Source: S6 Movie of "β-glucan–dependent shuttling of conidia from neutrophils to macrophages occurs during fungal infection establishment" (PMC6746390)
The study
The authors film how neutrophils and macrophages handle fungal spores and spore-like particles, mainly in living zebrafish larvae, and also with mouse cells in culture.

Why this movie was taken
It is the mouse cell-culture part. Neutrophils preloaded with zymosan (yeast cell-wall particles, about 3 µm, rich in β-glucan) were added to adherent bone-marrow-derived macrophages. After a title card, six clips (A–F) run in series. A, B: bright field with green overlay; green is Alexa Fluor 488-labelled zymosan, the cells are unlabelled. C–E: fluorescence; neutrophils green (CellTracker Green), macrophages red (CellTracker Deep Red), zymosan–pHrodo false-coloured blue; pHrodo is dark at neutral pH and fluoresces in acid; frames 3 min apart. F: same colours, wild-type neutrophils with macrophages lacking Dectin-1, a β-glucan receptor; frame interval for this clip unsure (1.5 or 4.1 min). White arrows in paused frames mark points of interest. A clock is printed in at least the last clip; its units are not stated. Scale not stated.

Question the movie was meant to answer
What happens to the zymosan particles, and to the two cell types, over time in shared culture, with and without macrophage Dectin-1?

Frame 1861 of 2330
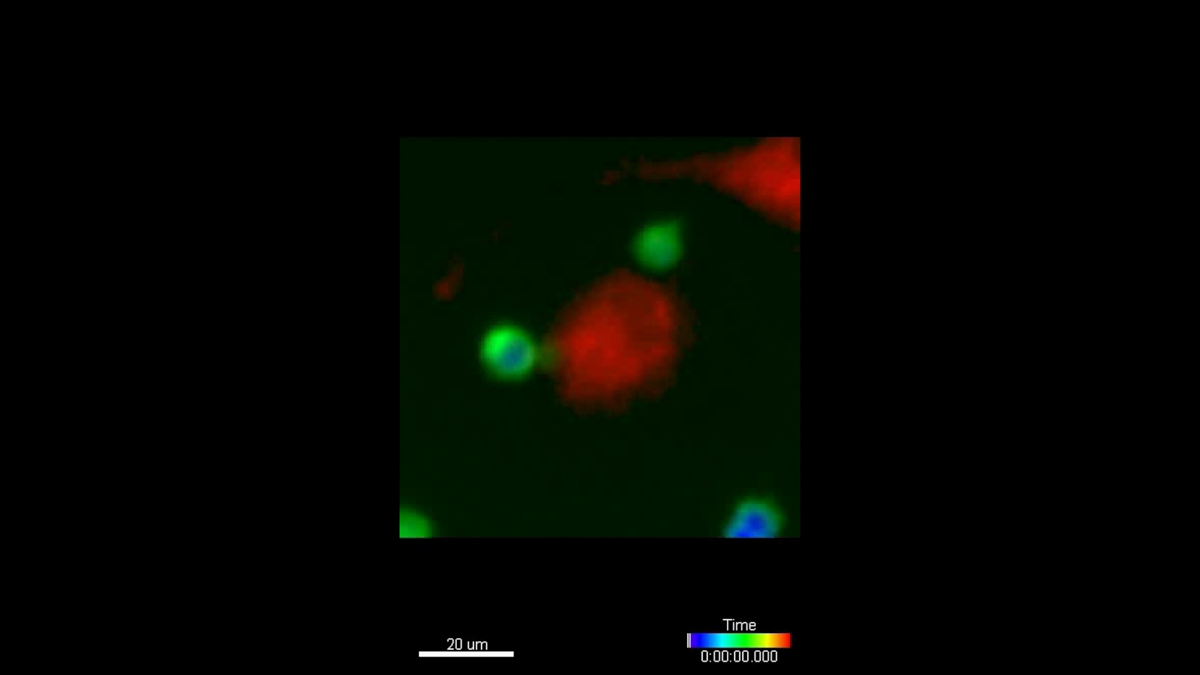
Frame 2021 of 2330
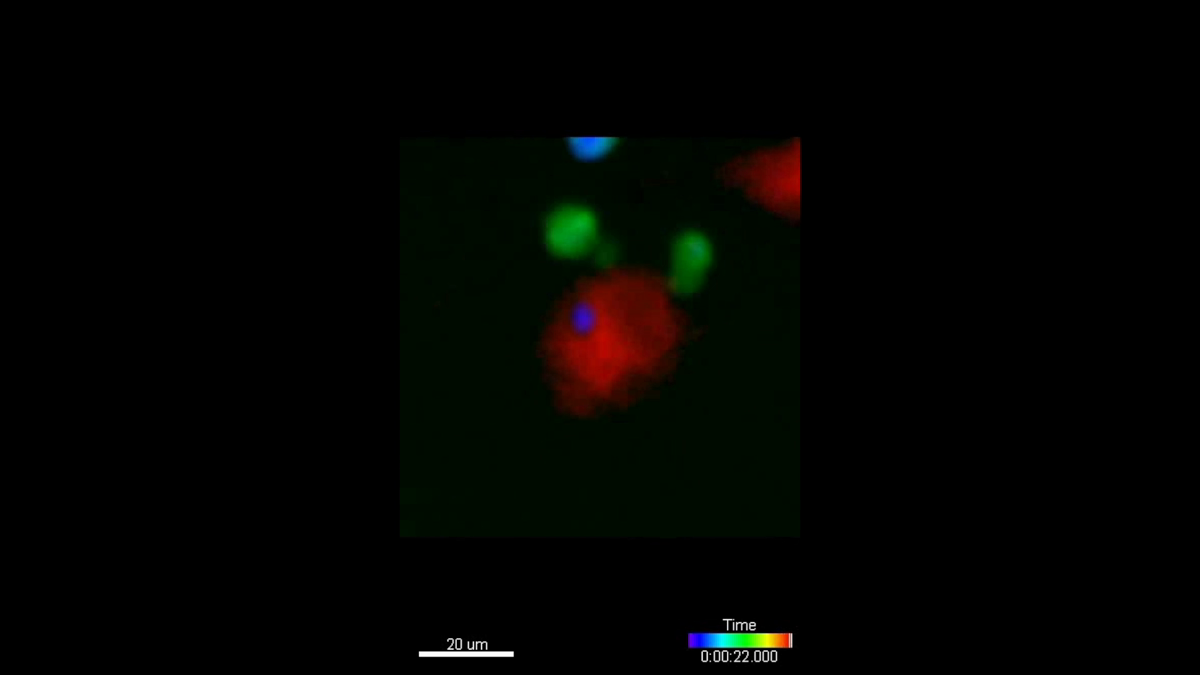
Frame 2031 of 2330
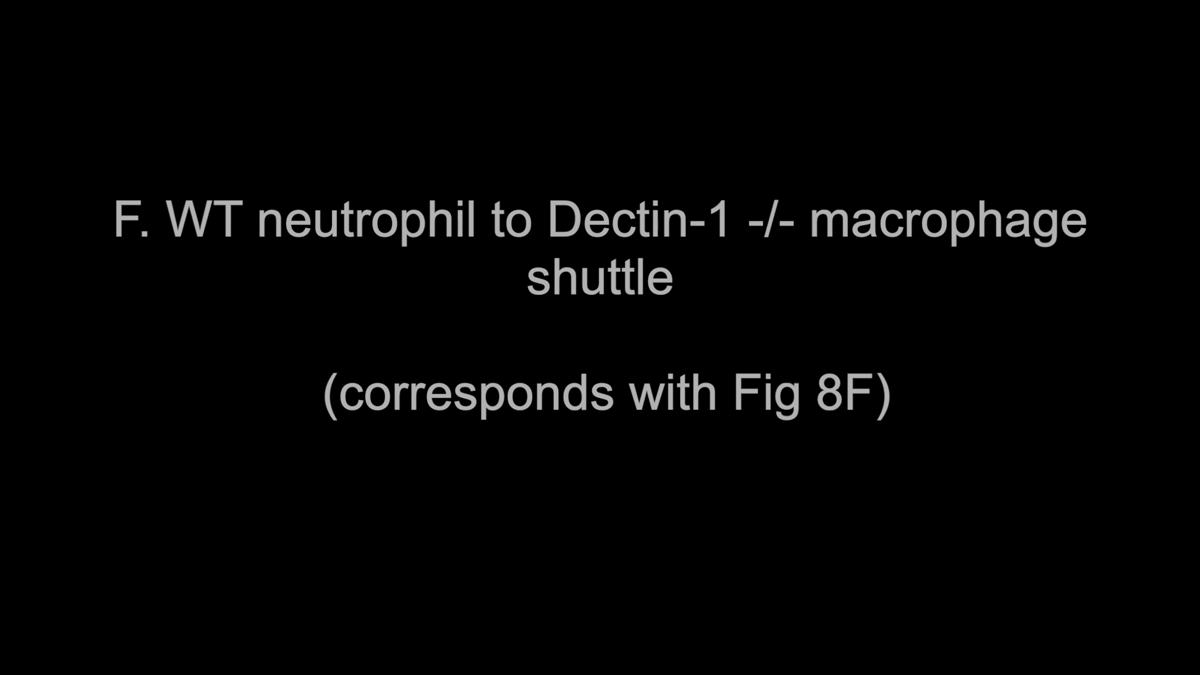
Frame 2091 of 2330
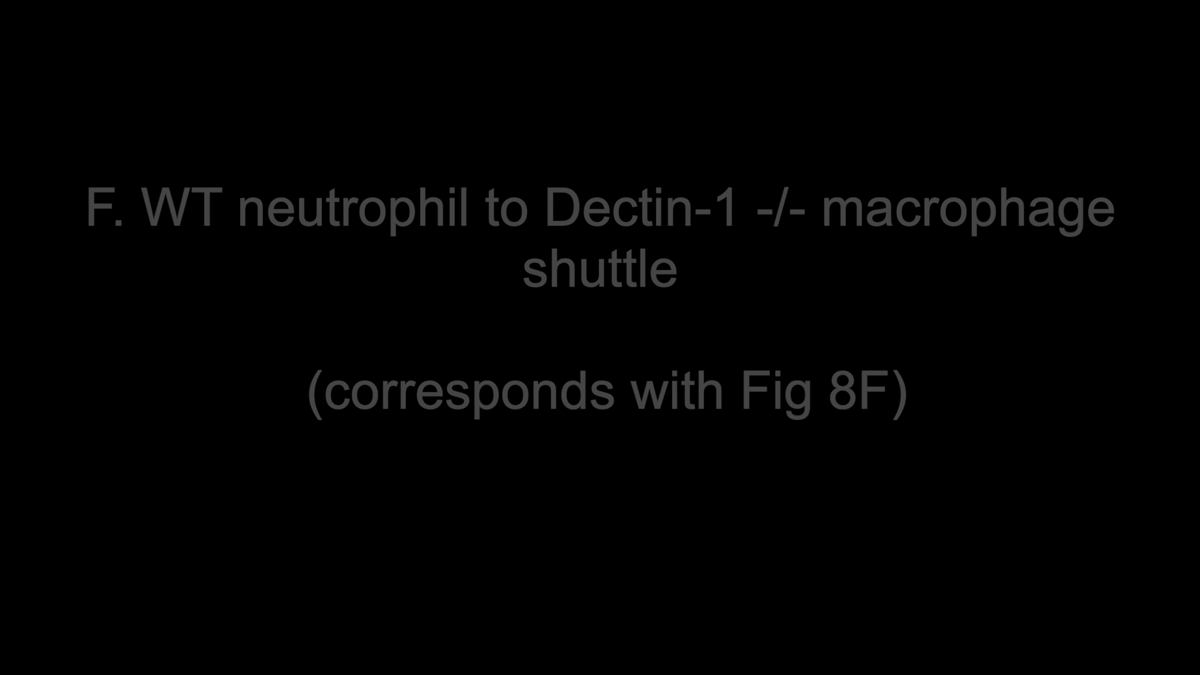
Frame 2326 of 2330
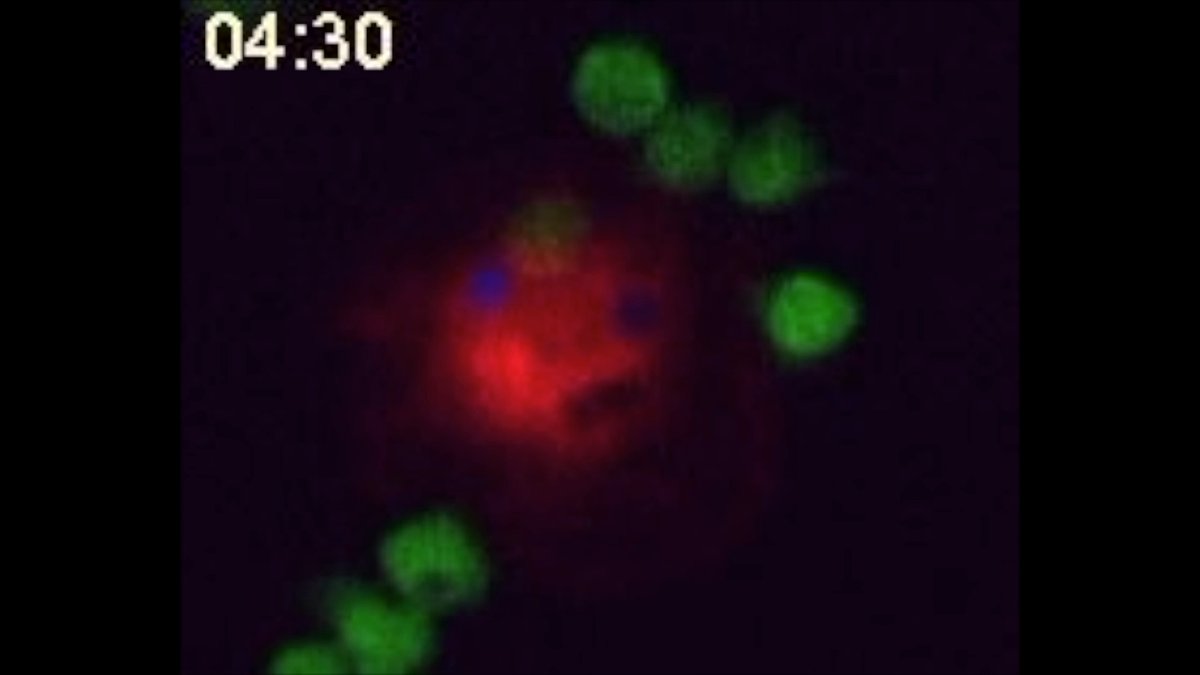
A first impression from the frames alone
Macrophage dye surrounds the particle while it is still at the neutrophil's border. In E (frame 1994) a faint rim of macrophage dye sits around the cargo at the donor's near side although the macrophage body lies across a gap. In F (frame 2259) a dye-free particle just outside a concave donor border is ringed by faint macrophage dye. By the notes, an arm then spans the gap and withdraws with the particle. This suggests the recipient's membrane reaches the particle before or during its exit, so capture may be coupled to release or even cause it, rather than following expulsion into medium. The rim and, in F, the arm are seen; extraction by pulling is inference. The same arrangement appears with a wild-type and a Dectin-1-deficient macrophage, so the reaching does not strictly need that receptor.

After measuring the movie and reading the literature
Macrophage dye meets cargo at the neutrophil's edge
In two of four fluorescence clips, faint macrophage dye appears around a yeast particle at the neutrophil's edge one or two frames before the macrophage has the particle; whether the macrophage pulls it out is untested.

What cannot be tested here comes first. There is no depth information, no membrane or actin marker, and no dye to show exposure to medium. Whether the macrophage pulls the particle out, or causes its release, is untested.

What is seen: in 2 of 4 fluorescent clips, macrophage dye reaches the particle before the particle is in the macrophage body. Clip D shows no rim, and C cannot be read.

In clip E the dye round the particle is near zero in 17 of 17 sampled earlier steps, then forms a ring (33.9 against 0.7-6.5) one 3-min step before transfer. It goes all the way round and overlaps the donor. The unpaused frame shows it, so the display mixing found in arrowed frames is not the cause. Against it, 4 of 44 control neutrophil-frames are at least as red with no transfer seen. A lamella lying over or under the cell remains a serious rival.

In clip F, with a Dectin-1-null macrophage, dye beside the donor rises at 34:30 (z 7.7), 42:00 (z 3.2) and 43:30 (z 12) against 41 baseline frames, with no change on the far side. The 42:00 value alone is weak: 4 of 173 control neutrophil-frames match it. The 43:30 frame is strong, with a continuous arm across the gap; at 45:00 the arm is gone and the particle is at the macrophage. At 34:30 contact was made and lost without transfer, once.

The extraction idea does not gain from this. The donor's notch looks open in 19 of 27 pre-transfer frames, and dye is raised in only one of them. Exit and cup share one frame interval, and the first contact failed. Direct contact by a thin process is the best reading, stronger in F than E; expulsion followed at once by uptake is still possible in F.

The main point is in the source paper. Its text argues for direct contact against expulsion and re-uptake, Fig 1E-F shows a macrophage tether with the conidium in its tip, seen moving in S1B, and Fig 9 draws the protrusion. Fig 8F prints the rim and arm. Dectin-1 being dispensable, but helpful, is its own result. Bright-field Fig 7 cannot show the rim. Contact-dependent transfer between living macrophages is known for bacteria (PMC4786427). What is left as new is small: the ring's timing in one clip and one contact without transfer in another.

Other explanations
1) Neutrophil expels first, macrophage takes the particle up at once: about 30% in F (at 42:00 the particle is already outside the concave border and the donor opens without contact), about 10% in E. S7 shows that drop-off transfer exists in fish.
2) Macrophage lamella above or below the neutrophil, no wrapping: about 30% in E (control neutrophils reach equal redness without transfer; no z), about 10% in F, where a particle-shaped hole moves together with the red.
3) Display mixing or compression: real in paused arrow frames of C and D, does not explain unpaused 1969, 2193, 2261, 2265; under 5%.
4) Macrophage debris already on or in the neutrophil: red flecks near the E donor (24.8 at the particle centre in 1889); about 10% in E.
Percentages are judgements and the rivals overlap.

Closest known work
PMC6746390 (source, opened): direct tethered transfer, macrophage tether holding the conidium, and transfer without Dectin-1 are all there; left over are the ring one step earlier in clip E and one contact without transfer in F. PMC4786427 (opened, search passages): living macrophages acquire bacteria on contact by a trogocytosis-related process; same contact-dependent transfer between live cells, different donor and cargo, no particle-sized cup in passages read. Abstracts only, not opened: PMC1976318 and PMC1988836 (lateral Cryptococcus transfer between macrophages), PMC9302974 (exocytosis then phagocytosis, the contrasting mechanism), PMC12716991 (macrophage trogocytosis and target tension).

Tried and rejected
Rim in C and D: not found or unreadable; donor redness in their arrow frames is display mixing. Coupling of notch opening to macrophage dye in F: tested and not supported (1 of 19 open frames); the openness score depends on threshold and one optical plane. Brightness as a specific marker in E: rejected (4 of 44 controls at least as red as the donor). My first report's 'donor closes round the particle again' as a response is withdrawn. Tracking row 1973 in a check locked onto the arrow and is discarded; the counter in a check drifts 1.5 after frame 2213, so printed clock values are used. Weaker F values at 01:30, 12:00, 21:00 (29-31) are not claimed. S7 was not quantified.

